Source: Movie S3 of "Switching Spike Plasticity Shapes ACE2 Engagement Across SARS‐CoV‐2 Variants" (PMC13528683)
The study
The authors use high-speed atomic force microscopy (HS-AFM) to film purified trimeric spike ectodomains from the ancestral virus and nine variants, and force spectroscopy to measure their binding to the receptor ACE2. The proteins are prefusion-stabilised, with an inactivated furin site.

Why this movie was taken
It is one of twelve raw recordings (Movies S1–S12) used to follow the three receptor-binding domains (RBDs) of a spike. The file has no variant label; from the order of the variants and the frame count it is probably Alpha, but this is not certain. A single molecule lies on mica in buffer at room temperature, with no receptor or cells. Trimers chosen for analysis had the stalk facing up and the RBDs touching the mica. Image colour is AFM signal, not fluorescence. Coloured dots and lines are manual tracking overlays: probably green, cyan and red for the RBD tips (farthest points from the centre) and dark blue for the spike centre. Field 80 × 80 nm, 0.8 nm per pixel, about 160 ms per frame. A white scale bar has no printed length.

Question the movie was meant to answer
How do the three RBDs move relative to the spike centre over time, and how far and how fast?

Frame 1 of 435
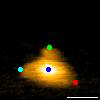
The subject is a single SARS-CoV-2 spike ectodomain, probably Alpha, lying on mica. Three identical chains form the trimer: the S2 parts make the central stalk, and the S1 parts carry the N-terminal domains and the receptor-binding domains (RBDs). From cryo-EM work, each RBD hinges between a "down" position, which buries much of its ACE2-binding surface, and an "up" position, which exposes it. On a virus, ACE2 binding favours S1 release and S2 refolding into the fusion machine. This construct is stabilised against that refolding and no receptor is present, so any RBD motion should be thermal, modified by contact with mica and the scanning tip.

The molecule starts spread and lopsided. Its tallest part, presumably the upward-facing stalk, sits at the marked centre, with lower protein extending outward to three tracked RBD tips. One RBD forms a distinct short lobe about 18 nm from the centre; the other two reach about 22 and 24 nm and merge into a broad base, with the widest angle between them. These reaches exceed those in cryo-EM structures, probably through tip broadening and perhaps splaying of S1 on mica. The unequal arms suggest the RBDs need not share one conformation, but a top view cannot assign "up" or "down", and one frame cannot show motion.

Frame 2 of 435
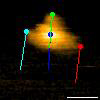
The spike stays intact and keeps its three-armed shape while the whole molecule shifts about 28 nm in roughly 160 ms. The stalk and all three RBD tips travel nearly together with almost no rotation, so the long tracks mostly record this common displacement rather than RBD motion. A reset or drift of the scan area is the likeliest cause; a free slide or a push by the tip would probably have turned or smeared the protein, though neither is excluded.

Relative to the centre, the changes are only a few nanometres and differ between arms. The distinct short arm shortens slightly, from about 18 to 16 nm, one broad-base arm draws in from 22 to 19 nm, and the other extends from 24 to 26 nm, while the angle between those two widens. This could be independent thermal flexing of the RBDs on their hinges, but with 0.8 nm pixels, manual tip placement and distortion during the shift, one step cannot establish it.

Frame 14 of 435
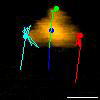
The spike stays in place over about 1.9 s while its three arms fluctuate to different degrees. The stalk drifts only about 3 nm, so the initial 28 nm jump does not recur, which favours a scan-area reset.

The short-lobe RBD stays the most confined. One broad-base RBD shuffles back and forth by roughly 10 nm around the rim, without lasting extension. The other makes two large excursions away from the short lobe. At frame 7 its tip swings about 15 nm down the flank and is nearly back within two frames. Between frames 10 and 12 it moves about 18 nm sideways and inward, its reach falling from roughly 23 to 16 nm, and by frame 14 it is again near its usual site. A rounded flank accompanies both trips, and a low lobe the second, so protein probably did rearrange.

Such repeated, reversible and uncoordinated motion fits thermal flexing against mica. However, 18 nm seems too far for an RBD hinge alone; the rest of S1 may have moved, the scanning tip may have pushed it, or the marker may have switched to another bulge of the blurred base.

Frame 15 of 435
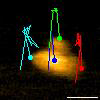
The whole spike jumps again, about 24 nm in one 160 ms frame, this time back toward where it began, ending about 9 nm short. This corrects my earlier statement that the initial jump does not recur. The stalk centre and the short-lobe RBD move together, and the trimer keeps its orientation and does not break up. Motion mainly across the scan lines again suggests a scan-area shift, but without a fixed landmark on the mica, sliding or a push by the tip remains possible.

Relative to the centre, the short-lobe RBD barely changes, with its reach still about 18 nm. The broad-base RBD that made the earlier excursions swings about 7 nm toward it, while the other shifts only 2–3 nm, away from the short lobe. Both moves therefore run in the same sense around the rim, but they are unequal and the short lobe does not share them, so the trimer did not simply turn as a rigid body. The protein outline agrees: the sloping flank becomes a rounded shoulder with a sharper step beside the short lobe. One S1 arm has therefore probably rearranged, through flexing or changed mica contact, although distortion during the jump could contribute.

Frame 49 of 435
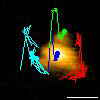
The spike now keeps its place and changes shape, with both broad-base arms mobile. Over 5.4 s the stalk drifts about 6 nm, carrying the short-lobe RBD with it at a nearly constant reach of 18 nm.

The RBD with the earlier large excursion makes repeated trips of about 20 nm along the rim, and its flank loses its taper as a low corner of protein briefly appears. The other, previously shuffling only about 8 nm, first extends to roughly 27 nm, then swings about 18 nm toward its neighbour within 0.8 s as its reach falls to about 18 nm. The protein follows: its extended flank withdraws and a bulge forms opposite the short lobe, then largely disappears, leaving a compact, rounded body. Mobility is therefore not confined to one broad-base arm.

Such swings probably involve the rest of S1 and changing mica contacts, perhaps with tip forces, beyond RBD hinging. The short lobe may be better anchored. Some tracked tips lie beyond clear protein, so their exact distances are uncertain.

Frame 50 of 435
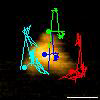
The whole spike shifts sideways by about 10 nm in one frame, with the stalk and the short-lobe RBD travelling together and that RBD's reach staying near 18 nm. Unlike the two earlier jumps, this one runs along the scan lines. It could still be an offset of the scan area, but a brief detachment and slide, or a push by the tip, now deserves more weight.

The trimer also changes shape, which a pure offset would not explain. Its compact, rounded body opens into a broad, roughly triangular one as low protein spreads out beneath the RBD that made the early excursion. That tip swings about 6 nm around the rim, away from the short lobe, and reaches slightly farther. The third arm moves only a few nanometres relative to the centre. Probably the S1 base has re-splayed into new mica contacts. Streaks along the flank facing away from the shift suggest unstable tip–protein contact, so distortion may exaggerate the spreading.

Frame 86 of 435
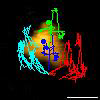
The spike moves gradually while all three arms change shape. Over 5.8 s the stalk marker drifts about 10 nm toward the short-lobe RBD's side, mostly without jumps, so stage drift or slow creep on mica is likely.

The low S1 corner that spread at the last jump does not simply withdraw. Within about 0.3 s it swings some 13 nm up the flank as a rounded, almost separate knob, with its RBD tip on the outer edge, and then merges into a small protrusion beside the body. Tip and protein move together, so this is one of the better-supported S1 swings; the tip then keeps shuttling along this flank.

The third arm also rearranges. Its tip swings toward the short lobe as the stalk marker hops about 7 nm the same way and back, then moves about 26 nm within 1 s, and a distinct protein lobe forms opposite the short lobe. A second later that lobe has withdrawn, leaving a compact body. This is probably S1 detaching and reattaching, perhaps with tip forces, since an RBD hinge alone seems too short.

The short-lobe RBD also swings about 8 nm sideways and returns, its lobe briefly blending into the body, so my idea that it is better anchored holds only in part: its reach stays near 15–19 nm, but its direction does not.

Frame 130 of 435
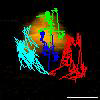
The spike remakes its S1 outline without falling apart, and the short-lobe RBD now takes a larger part. Over about 7 s the stalk marker drifts some 6 nm further toward that RBD's side, as before. The short lobe first narrows into a distinct knob, then swings about 9 nm sideways within roughly 1 s as a flattened lobe, swings back, and finally blends into a broad body. Its reach varies from about 14 to 21 nm, so my earlier range was too narrow.

The early-excursion RBD ends nearer the short lobe, roughly 13 nm around the rim relative to the centre. Protein on the side opposite the short lobe withdraws, supporting real S1 rearrangement. The third arm's tip swings about 20 nm in 1.3 s, but starts beyond clear protein, so that distance is doubtful.

The stalk region looks lower from about 2 s onward, while the visible area of the protein hardly changes. The trimer may have tilted or settled, or the tip or contrast may have changed; this interval does not show that spreading of S1 lowers the stalk.

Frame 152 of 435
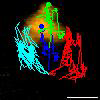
The spike re-forms its separate short lobe while its opposite flanks behave differently. Over about 3.5 s the stalk marker moves some 6 nm toward the short-lobe RBD's side. The third arm and the far edge of the body follow by similar amounts, so most of this is whole-molecule drift or creep.

Within that drift, the short-lobe RBD's reach grows from roughly 16 to 19 nm. Its lobe, merged with the body at first, is streaked across the scan lines and then stands out as a narrow knob within about 0.6 s. Probably this part of S1 regained a distinct mica contact, though the streaks suggest the scanning tip disturbed it.

The early-excursion arm then pushes out a low tongue that gives way within about 0.5 s to a pointed extension nearer the short lobe, about 19 nm from the stalk. Roughly 0.6 s later that protein has drawn back. This rapid reversal again fits transient S1 splaying better than lasting opening, and the third arm's calm shows the arms are not moving in concert.

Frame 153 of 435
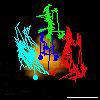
The whole spike is displaced about 25 nm in one 160 ms frame, away from the short-lobe RBD's side and across the scan lines. The stalk and the short-lobe RBD move together, and that arm's reach (about 18 nm) and direction barely change. The jump nearly cancels the creep since frame 50 and brings a molecule close to the field edge back to mid-field. The operator therefore probably re-centred the scan area, which also makes slow stage drift a likelier cause of the creep than sliding on mica.

The S1 outline still changes: low protein now splays beneath the early-excursion RBD, on the side away from the short lobe, with that tip about 17 nm from the stalk. A pure offset would not add this lobe, so this S1 arm probably made a new mica contact, although distortion while the scan settled could exaggerate it. The third arm's position is hidden by overlapping tracks, so its own motion cannot be judged.

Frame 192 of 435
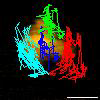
The spike resumes its creep while its S1 outline rearranges. Over about 6.2 s the stalk marker moves some 12 nm toward the short-lobe RBD's side, and the opposite edge of the body follows by a similar amount. This gradual, shared motion after re-centring again favours stage drift.

The low protein splayed beneath the early-excursion RBD withdraws within about 2 s, so that mica contact was brief too. Meanwhile the short-lobe RBD swings about 8 nm toward the third arm within 1 s. A broad lobe later extends about 17 nm from the stalk, pointing more toward the early-excursion side. It is probably the same S1 arm swung back, but crowded tracks hide the tip.

By the end, the tallest protein lies toward the early-excursion side and the third arm's side is a low, broad shoulder. The trimer may have tilted, or the third S1 arm flattened onto mica; scanning-tip effects could contribute. The third arm's tracks extend roughly 28 nm from the stalk, near the shoulder's faint edge, so that reach is uncertain.

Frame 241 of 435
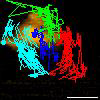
The spike first gathers in its third arm, then its short-lobe arm sweeps widely, so its S1 arms keep exchanging spread states. By about 2.6 s the low shoulder under the third arm has drawn in, from roughly 28 nm from the stalk to about 21 nm by the end, which favours a temporary S1 contact with mica. The body is then compact and tall.

From about 6 s the short lobe changes shape in almost every frame. It stands out as a knob reaching about 22 nm and withdraws, flattens into a lobe about 25 nm long toward the early-excursion side, rises into a narrow lobe of similar length, then appears as a streaked strip stretching some 30 nm to the field edge, and within 0.5 s is a short lobe again, about 15–17 nm out. Protein lies beneath these tips, so the sweep is probably real movement faster than one 160 ms scan, which would shear the lobe. An S1 arm may have come partly loose and been dragged by the tip; for the longest strip, loose material caught by the tip is also possible.

The early-excursion RBD holds a reach near 22 nm, swings some 16 nm around the rim away from the short lobe, then extends to about 26 nm over a low, tapering protein foot, so S1 has probably splayed there too. The stalk marker moves about 8 nm, mostly in the first 2.6 s, so the creep is not steady.

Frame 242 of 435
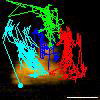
The whole spike is displaced about 30 nm in one 160 ms frame, away from the short-lobe RBD's side and mostly across the scan lines, without breaking up. As at frame 153, the jump reverses the accumulated creep and moves a molecule near the field edge back inward, so the operator probably reset the scan area again. A slide or a push by the tip is not excluded.

The S1 outline also changes. The narrow foot beneath the early-excursion RBD merges into a broad, low base that runs toward the third arm's side, and the body tapers toward the short-lobe RBD. The early-excursion tip travels about 37 nm, farther than the short-lobe tip by some 7 nm, so this arm has probably swung or splayed farther away from the short lobe on mica. No tall peak stands out, which fits a flattened trimer, but distortion during the jump could stretch it. Tracks hide the stalk and the third tip, so their reaches cannot be judged.

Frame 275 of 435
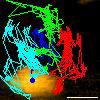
The spike recovers from its flattened state and draws in its short-lobe RBD, while the early-excursion arm switches between two sites. The low base gathers within a few seconds into a compact body, tallest around the stalk by the end, consistent with S1 losing some of its mica contacts.

The short lobe becomes low and narrow, varies in prominence, then disappears into the body as its tip's reach falls from about 24 to 15 nm. This arm has probably folded in or moved beneath the trimer. The early-excursion tip moves some 25 nm between the flank and the far rim and back, once within about 0.3 s, at a reach of roughly 17–25 nm; a tapered flank at its later position supports S1 resettling there. The third arm, briefly a pointed extension, then stays within a patch about 10 nm wide.

The stalk creeps about 7 nm away from the short-lobe side, reversing the earlier direction, as another object enters from the opposite edge. Their shared direction favours stage drift over sliding. The far rim nears the field boundary, so some reaches may be cut short.

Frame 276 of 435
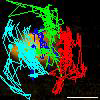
The whole spike is displaced about 27 nm in one 160 ms frame, this time toward the short-lobe RBD's side and across the scan lines, without breaking up or turning noticeably. It had been creeping toward the field boundary and now lies back inside the field. The second object, which had entered at the opposite edge, leaves view at the same moment, as expected if both shifted together. This offers a rough landmark that earlier jumps lacked, and it makes a re-centred scan area more likely than a slide or a push by the tip.

Relative to the stalk, the early-excursion RBD keeps nearly the same direction and a reach of roughly 18–20 nm, and the third arm stays near 20–22 nm, so neither clearly rearranged. More low protein appears on the side away from the short lobe, but that rim was probably cut off before, so it need not mean S1 splayed. Overlapping tracks hide the short-lobe RBD's tip, so whether it remains folded in cannot be judged.

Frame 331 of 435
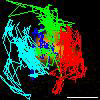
The whole spike jumps sideways once, then settles into a steadier place. About 0.8 s in, the stalk, the short-lobe tip and the third-arm tip all shift roughly 9–11 nm along the scan lines toward the third arm's side within one 160 ms frame. Such a shared step is not slow drift: the scan area may have been offset, or the molecule may have briefly detached and slid. Loose material flickers as streaks beyond the short-lobe RBD only 0.3–0.6 s later, so it is not shown to have caused the step, though it makes a push by the scanning tip plausible.

The short-lobe arm, hidden at first, shows that it is still mobile. Just before the jump a lobe pushes out some 20 nm from the stalk for one frame. By about 1.5 s low protein appears instead toward the third arm, under its swinging tip, and near 4 s a bulge on the early-excursion side lasts about two frames. These quick reversals fit brief S1 excursions better than lasting opening.

Otherwise the body stays near this site. Tall protein persists between the stalk and the third arm, whose tip shuttles along the rim, and protein on the early-excursion side draws in. A later 13 nm swing of the short-lobe tip toward the third arm lies beyond clear protein, so it is doubtful. Tracks hide much of the outline.

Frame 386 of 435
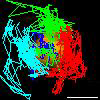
The spike stays near the same site for about 8.8 s while its S1 arms spread and retract in turn. By about 2.9 s, low protein pushes out on the flank opposite the short lobe, between the third and early-excursion arms. It is fullest near 5 s, when the tall protein beside the third arm looks lower, then largely withdraws as that peak returns. The third arm's tip works along this flank, so probably part of its S1 splayed onto mica and lifted off again, although tip or contrast changes could alter the apparent height.

The short-lobe arm instead flickers. Small bulges appear on its early-excursion side near 1.2 s and again near 5.9 s, each lasting only one or two frames; during the second, its tip reaches some 15 nm that way. This protein support makes these swings more convincing than the last one, but their brevity suggests fleeting excursions rather than a new S1 position. A third-arm mark deep in the early-excursion arm's territory could instead be a marker switch. With little whole-molecule displacement, these changes favour local rearrangement over scan offset, but tip forces remain possible.

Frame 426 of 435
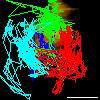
The whole spike probably creeps toward the short-lobe RBD's side while stretching along that axis. Over about 6.4 s the low protein opposite the short lobe withdraws, and the third arm's tip follows that receding edge inward. The stalk marker also seems to shift toward the short lobe, so stage drift or sliding probably contributes.

On the leading side, a rounded lobe appears about 2.9 s in, from one frame to the next, with the short-lobe tip at its edge. It then persists for the remaining 3.5 s or so, reaching the field boundary as that tip moves outward. Part of S1 may have extended onto mica, more lastingly than the earlier bulges. However, tracks hide its link to the body, and scan-line streaks suggest mobile material, so a second object picked up by the marker is also possible.

The early-excursion tip makes a long dash toward this lobe, perhaps a marker switch. Two later trips on its own side, near 4.5 and 6 s, have better support: a small protein bulge appears beside the tip and is gone within about two frames, so that S1 arm probably flicks outward and back.

The tall protein beside the third arm persists, then looks lower by the end, consistent with flattening or tilt, though tip effects could contribute.

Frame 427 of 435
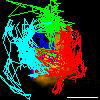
The whole spike is displaced by roughly 20–30 nm in one 160 ms frame, away from the short-lobe RBD's side and across the scan lines. Protein vanishes from the short-lobe boundary, the old stalk site goes dark beside a remaining strip of protein, and the opposite rim reappears beyond the tracks, between the early-excursion and third arms. As at frames 153 and 242, this undoes a creep that had carried the molecule to the field edge, so the operator probably reset the scan area again. Stage drift therefore becomes the likelier cause of the preceding creep, although a slide or a push by the tip is not excluded.

The lobe at the boundary may now be that strip near the short-lobe side. This would not show that it belongs to S1, because an offset would move a separate object equally. The reappearing rim is low and tapered, perhaps S1 lying against mica, but tracks hide the stalk and much of the RBD tips' motion, so no hinge motion can be judged.

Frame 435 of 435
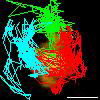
The spike stays at its new position for about 1.3 s, without another jump, while the S1 protein on the rim opposite the short lobe sweeps out of place and back. The third arm's tip first travels along this rim away from the early-excursion side, about 10 nm within roughly 0.3 s and some 22 nm within 0.8 s. The low protein empties from that end of the rim over the same time, then the rest of the rim fades. In the next frame the tip's track runs back along the rim and low protein refills it. Tip and protein leaving and returning together make this one of the better-supported movements late in the film. Part of S1 has therefore probably lifted from mica and resettled; tip-induced disturbance is possible, and RBD hinging alone would not explain the broader change in outline.

The stalk marks vanish only in the last frame, an overlay change rather than loss of the stalk. This exposes protein that appears to join the body to the strip near the short lobe. The strip is thus more likely part of the spike than a separate object, although tracks still hide which arm it belongs to and whether any RBD is up or down.

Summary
A single spike ectodomain, probably Alpha, stays together for about 70 s while its S1 arms rearrange around the S2 stalk. With no receptor present, the likely drivers are thermal motion, mica contact and scanning-tip forces. The spike starts with three unequal arms. Through about 8 s the short-lobe RBD keeps a reach near 18 nm while the other two arms swing along the rim. From about 8 to 31 s, S1 lobes spread and withdraw, often within 0.3–2 s, and the short-lobe arm also proves mobile. At about 37–39 s that arm sweeps out to 25 nm or more and back; then the body is low and broad, and by 44 s compact again with the short lobe drawn in. Brief lobes and spreading continue to the end.

The whole molecule also jumps by 10–30 nm at about 0.2, 2.2, 7.8, 24, 39, 44, 45 and 68 s. Most jumps run across the scan lines and several reverse creep toward the field edge, and another recording of the set shows similar jumps, so re-centring and stage drift are likely. The two sideways steps (7.8 and 45 s) could also be slides.

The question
This movie answers the question only partly. The arms move reversibly and mostly independently, shifting direction as well as reach. In frames 15–128, where tracks are clearest, the short-lobe tip stays about 15–20 nm from the stalk, the early-excursion tip 16–23 nm and the third tip 16–28 nm. After subtracting the stalk, mean frame-to-frame speeds are about 13–25, 36–39 and 30 nm/s, including hand-placement error; faster motion is missed at 160 ms per frame. The broad-base tips cover arcs of roughly 50–90° within 5–7 s, the short lobe less. Earlier HS-AFM of ancestral spike on mica found reaches of 10–20 nm, 40–45 nm/s and similarly wide arcs, without noticeable tip dragging [PMC9789309], so this spike behaves comparably. Dashes beyond visible protein are doubtful. Raw tracks include drift and jumps and hide much of the protein after frame 192. The swings probably involve more of S1 than the RBD, and up or down cannot be assigned.

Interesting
First, the short-lobe arm changes shape almost every frame in 229–241, just before the body looks low and broad. One S1 arm may have partly come loose, akin to the open and closed quaternary forms of soluble spike found by ultracentrifugation [PMC10573103]. Confidence is low: it happens once, and the tip could have dragged the arm. Apparent height showed no consistent link with S1 spreading elsewhere. A protomer-crosslinked trimer and calibrated height would test it.

Second, S1 lobes often appear and vanish within 0.2–2 s, some in one or two frames (50–53, 280, 300, 339, 368, 424). This could reflect brief binding of positively charged S1 patches to negatively charged mica. I am fairly confident that the lobes are transient, but not of the cause. Lobe lifetimes could be compared across salt concentrations, surfaces and tip forces.

Third, the short-lobe arm is confined early, then mobile, then folded in (frames 1–50, 86–130, 242–275), and flickers out again later. One arm may switch between slowly exchanging states, or its mica anchor may fail. Confidence is low, with one molecule and uncertain marker identity. Stalk-subtracted tracks from many molecules, alongside RBD-locked mutants, would separate these.

